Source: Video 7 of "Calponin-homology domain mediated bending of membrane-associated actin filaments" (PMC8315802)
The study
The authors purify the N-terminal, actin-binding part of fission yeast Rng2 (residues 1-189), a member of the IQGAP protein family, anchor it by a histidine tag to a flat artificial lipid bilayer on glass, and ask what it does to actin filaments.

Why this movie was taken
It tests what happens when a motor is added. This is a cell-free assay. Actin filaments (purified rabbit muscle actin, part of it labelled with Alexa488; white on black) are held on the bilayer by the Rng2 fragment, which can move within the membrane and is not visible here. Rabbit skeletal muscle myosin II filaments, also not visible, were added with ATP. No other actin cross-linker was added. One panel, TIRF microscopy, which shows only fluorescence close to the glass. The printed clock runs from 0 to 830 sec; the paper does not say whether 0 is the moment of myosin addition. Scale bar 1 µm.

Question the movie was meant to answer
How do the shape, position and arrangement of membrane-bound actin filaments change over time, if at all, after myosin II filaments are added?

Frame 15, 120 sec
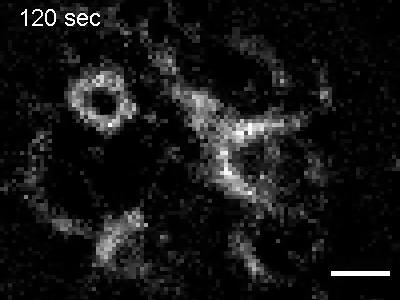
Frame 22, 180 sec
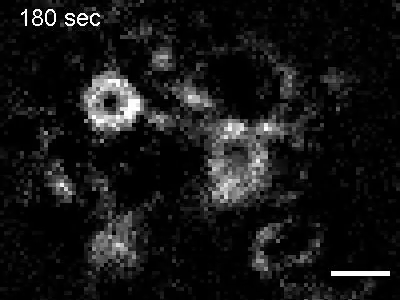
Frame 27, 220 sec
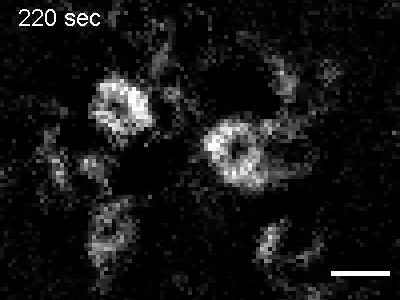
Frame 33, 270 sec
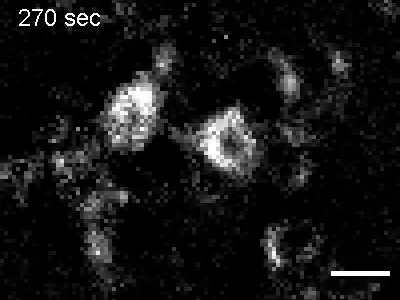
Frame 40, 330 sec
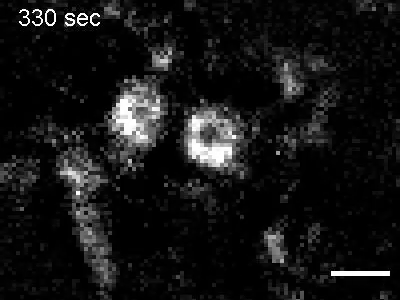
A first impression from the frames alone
Two Rng2-held actin rings tighten over minutes with no added cross-linker. Seen: the first ring closes by about 90-120 sec and is then about 1.1 µm across. It compacts to about 0.9 µm by 340 sec and loses nearly all its opening. The neighbouring loop shortens from about 1.4-1.5 µm to about 0.95 µm by 300 sec and keeps an opening near 0.3 µm. Both rings brighten as they tighten. Established: muscle myosin II with ATP slides actin filaments, and net contraction of actomyosin usually benefits from cross-linking. Inference: curvature and membrane tethering by the Rng2 fragment may be enough to make a ring that myosin can contract. This would be a minimal version of a cytokinetic ring. Myosin is invisible and this movie has no matched motor-free record, so the motor's role is inferred.

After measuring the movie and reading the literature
Muscle myosin slowly tightens actin rings
After muscle myosin is added, small actin rings on an artificial membrane get smaller and denser over a few minutes without a separate cross-linker; this is real, but it is what the source paper itself reports, and one of the two rings loses its hole mostly by filling in with actin.

Fission yeast Rng2 bends actin on a membrane, and the question is whether myosin can then tighten the rings. What cannot be tested here comes first: no myosin-inhibited record or visible myosin is available, and every motor-free movie is shorter than the contraction. The pixels show the shrinkage; the cause is inferred.

Both rings in this movie shrink, but unequally. The right-hand ring goes from 0.58 to 0.335 µm in radius, almost all of it between about 170 and 250 s, then nearly halts with its hole open until it meets its neighbour. Its actin per unit length rises about 1.4-fold, as sliding into greater overlap would give.

The left-hand ring loses only 13% of its radius by 170-220 s. Its hole then vanishes between about 210 and 260 s while its outer diameter stays at 0.98-1.00 µm; a second measure agrees within noise. A thin ring with so bright a centre would be about 0.7 µm wide. So this hole mainly fills with actin, followed by slight further narrowing. Focus loss is unlikely, because the ring beside it stays sharp.

In Video 8, the only other myosin movie, three of three rings shrink at first. One shrinks cleanly, one shrinks and fills together, and one widens again. Altogether four of five rings finish smaller. In motor-free Video 1, two of two measured rings hold their radius for up to 70 s. This excludes the fast phase of the right-hand ring but not slow shrinkage like the left-hand one's. Brightening is weaker evidence, since motor-free rings in Video 5 also brighten and thicken.

None of this is new relative to the source. The abstract states the contraction; Figure 3E-G gives rates and curvatures; Figure 3-figure supplement 5A prints these same two rings. The Discussion says that constriction without added cross-linkers 'was not evident' beforehand, and proposes that a myosin filament is both motor and cross-linker on an inward spiral. That proposal is untested there and here. Related papers show anillin-driven constriction without myosin, actomyosin rings contracting in vesicles, and the same Rng2 domain slowing actin on myosin.

What remains is a caution from one ring: shrinking and filling are different processes, and measuring closure along a line could mix them. The finding is sound in outline, already published, and deserves a low discovery score.

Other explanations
1. Rng2 bending alone. For: motor-free rings with curvature up to about 3.5 /µm exist. Against: measured motor-free rings keep their radius for up to 70 s and mean curvature is higher with myosin. Not excluded for slow shrinkage. About 0.1.

2. Recruited or inward-wound actin fills the hole. For: ring A fills at constant outer size, after a bright patch appears (frames 22-28) and a 31% signal gain. In motor-free Video 5, rings brighten and thicken in place as formin adds actin, so brightening is not proof of a motor. Against as a general rule: clear in only 1 of 5 rings; Video 8's right ring narrows about 20% as it fills. As the account of A's lost opening about 0.75; as the account of all the shrinkage about 0.03. Winding, stacking and tilt cannot be told apart.

3. Focus or display clipping. For: clipping inflates walls. Against: B, about 1.5 µm away, keeps a sharp hole with steady wall width (about 0.12 µm) while A fills. About 0.03.

4. Bleaching or filament loss. Against: local signal rises at A and density rises at B while the field dims. About 0.02.

5. Passive cross-linker contraction, as with anillin. None was added, and the paper cites the equivalent IQGAP1 fragment as monomeric and non-bundling. About 0.03.

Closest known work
Nearest: PMC8315802 (source, opened): same movie, same rings, same claim including the missing cross-linker. Nothing in the reported finding is left as new; what is left is a measurement detail in one ring (filling at constant outer size).
PMC8319318 (passages opened): rings of several micrometres constrict through anillin without a motor and slow down as they tighten. Differs: needs a cross-linker, no myosin.
PMC8050101 (passages opened): membrane-bound actin rings in vesicles contract with myosin. Differs: vesicles and bundled actin.
PMC9610768 (passages opened): the same Rng2 domain, sparsely bound, inhibits actin movement on myosin II; may help explain slowness (inference). No ring contraction in the passages read.
PMC5344676 (abstract only): yeast myosin II as motor versus cross-linker.

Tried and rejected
Ring-score centring: locks onto A's filled disc after 250 s; replaced by the ring-plus-disc fit.
Fixed-threshold area: confounded by brightening.
Ray-based outer diameter in Video 8: its centre did not follow the right ring, so those late values (0.56-0.80 µm) were discarded and repeated with a moving centre. That version in turn mis-segments the middle ring at 100-140 s and at 380 s.
My earlier statement that two Video 8 rings fill at constant outer size: withdrawn. The right ring narrows too and the left was not separately tested.
Steady contraction of ring B: rejected; fast phase then near-halt.
Motor-free movies as full controls: rejected; all too short, and filament density and age are not matched.
Brightening as evidence for the motor: rejected; motor-free rings in Video 5 brighten too.

